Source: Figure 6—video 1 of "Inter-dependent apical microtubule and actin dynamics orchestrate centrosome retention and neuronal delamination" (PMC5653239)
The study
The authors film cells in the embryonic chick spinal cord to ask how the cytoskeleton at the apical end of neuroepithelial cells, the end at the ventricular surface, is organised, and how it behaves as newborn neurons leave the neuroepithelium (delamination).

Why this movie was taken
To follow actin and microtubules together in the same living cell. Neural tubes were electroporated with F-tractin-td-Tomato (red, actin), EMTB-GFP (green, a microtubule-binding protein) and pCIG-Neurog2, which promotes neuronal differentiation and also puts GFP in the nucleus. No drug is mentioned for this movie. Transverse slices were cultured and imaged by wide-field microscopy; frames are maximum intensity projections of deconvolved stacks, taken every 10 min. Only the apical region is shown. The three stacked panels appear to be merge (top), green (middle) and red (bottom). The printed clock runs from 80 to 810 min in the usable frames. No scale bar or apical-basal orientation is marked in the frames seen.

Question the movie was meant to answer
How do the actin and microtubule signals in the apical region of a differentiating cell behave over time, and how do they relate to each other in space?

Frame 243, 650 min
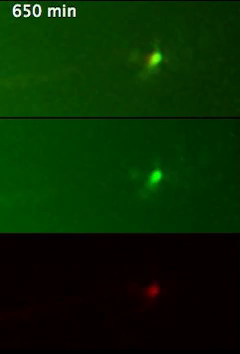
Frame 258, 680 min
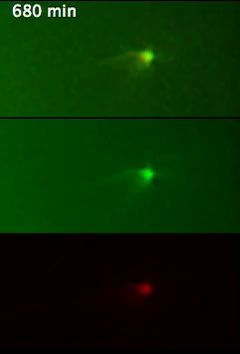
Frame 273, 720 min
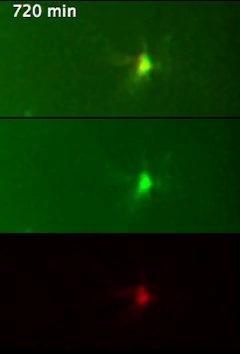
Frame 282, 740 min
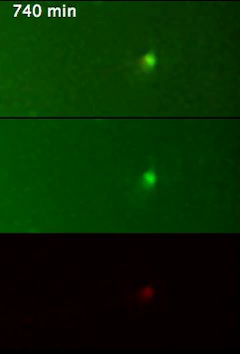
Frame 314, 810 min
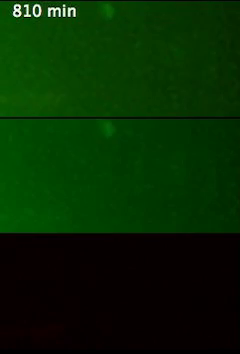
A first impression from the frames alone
Broad, EMTB-rich endfoot just before release, with collapse and withdrawal following within about 50 min. Seen: both markers broaden from 680 to 720 min, and at 720 min EMTB covers its largest area of the movie. The knob is smaller and dimmer at 740 min, a faint spindle at 770 min, and has moved toward the process by 790 min. Established: delamination in this tissue involves actomyosin constriction and abscission of the apical tip. A simple model of progressive narrowing would predict the smallest endfoot just before release. Inference: the last tight state (650-670 min) may already have cut or weakened the junctional belt, so that the endfoot relaxes, fills with microtubules and then lets go. Refocusing, tilt and display saturation could exaggerate the broad state.

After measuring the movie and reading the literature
Cell tip briefly broadens before letting go
In one newborn neuron (1 of 1 in this movie), the total microtubule signal and width of the tip peaked about 50 minutes before it withdrew, then the tip shrank and dimmed in place for three frames; this fits the build-up and loss the authors already plot, and nothing here tests whether the tip had relaxed or been cut early.

A newborn spinal-cord neuron leaves the ventricular surface by tightening an actin ring, with microtubules packed inside, and cutting off its tip. The first reader saw the tip broaden at 680-720 min, and proposed that the belt had already been cut so that the end-foot relaxed. That needs a junction or membrane marker and raw stacks, which this movie lacks; the cut is untested.

The peak is there, in 1 of 1 cell. At 720 min the microtubule signal has its largest half-maximum area (156 px, against 98 ± 16 at 530-670) and integrated signal (39,015 against 28,255 ± 2,626); 730 is next. Clipping is too small to produce it. But it is two time points, not a steady rise. The fixed-level area the reader relied on beats 620 min by only 535 to 527, peak brightness is not raised, and core signal at 720 is below 550. Actin widens at 710-720 but is not at its own maximum. Similar elongations at 290 and 590 led to no release.

At 740, 750 and 760 min the tip is compact (86, 69, 77 px) and both signals fall, actin by nearly half from 730 to 740, while the knob stays in place. It moves only at 770. The last attached state is small, as constriction predicts. The relaxation reading is not supported.

The source paper accounts for most of it. Its control plots show EMTB rising about threefold, peaking within 30 min of abscission and then dropping. The text cites this movie, 12 cells, for accumulation until final abscission and rapid depletion afterwards. Figure 6A skips 720-730, and area is not plotted. Pulsed constriction is known in mouse gastrulation, and reduced lateral protrusions in newborn neurons of this tissue.

Of five other movies, one (Figure 4 video 3) speaks against a late widening and three cannot be judged. Figure 8 video 2 shows a broad EMTB band as the centrosome overlies it, then a compact one, then withdrawal. But equally long bands occur there without a crossing, and its brightness does not peak then. Centrosome transit as the cause is therefore only a weak lead from one cell. Aligning EMTB width to crossing in the authors' eight filmed cells would test it.

Verdict: a real peak in one cell, timing corrected, ordinary explanation, rise and loss already in print. What is left as new is a brief width peak, seen clearly once.

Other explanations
(a) Relaxation after the belt was cut at 650-670 (first reader), about 5%. Needs a junction or membrane marker: cannot be run here. For: red is compact and weak at 650-680. Against: green is within scatter, the knob stays in place to 760, and it is small again before leaving. (b) Focus, tilt or deconvolution halo as sole cause, about 12%. Needs raw stacks: cannot be run. For: green halo/core ratio is high at 710-720 (1.13, 1.10), peak brightness is not raised, and 720's core signal does not exceed 550. Against: the ratio is as high at 590-630 (up to 1.07), and core signal at 720-730 is not lowered as defocus would predict. (c) Fine lateral or basal processes extended then withdrawn, about 8%. For: star-like spikes at 560 and 700-730; green ring signal on the basal side falls from 4,960 at 730 to 2,463 at 740; such withdrawal is published. Against: spikes cannot be told from wide-field deconvolution streaks. (d) Centrosome crossing the band as main cause, about 5%; see novel case.

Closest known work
Nearest: PMC5653239 (source, opened): same cell, same build-up and loss; plots intensity only. Left as new: only the half-max width peak at 720-730 and the smaller state at 740-760, in one cell. PMC8995095 (opened): chick endfeet carry lateral protrusions with actin and microtubules; Tuj1+ newborn neurons have smaller endfeet and reduced protrusions, inferred to be withdrawn before delamination; fixed comparison, not timed to release. PMC5945229 (opened): apical area shrinks before N-cadherin falls in chick neurons; fixed population data, so brief expansion would be missed. PMC10171865 (opened): ingressing mouse epiblast cells constrict in pulses with small expansions; other tissue, true apical outlines. PMC7892903 (opened): review, AJ-ring constriction. Das and Storey 2014 (PMC4066580): not in the open collection, not read.

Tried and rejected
Repeated or spliced frames: only repeats within each time point, no special jump at 720. Saturation as sole cause: 12 clipped pixels, higher cut-offs agree. Green fading: not seen. Fixed-level area as a width measure: rejected, it follows brightness. 'Special tight state' at 650-670: not distinct in green. Tip tracking failed in dim frames of Fig 6 videos 3 and 7, and Fig 6 video 5 has neighbouring cells, so they count neither way. Earlier wording that core green signal is at its maximum at both 720 and 730 was wrong: 550 exceeds 720.

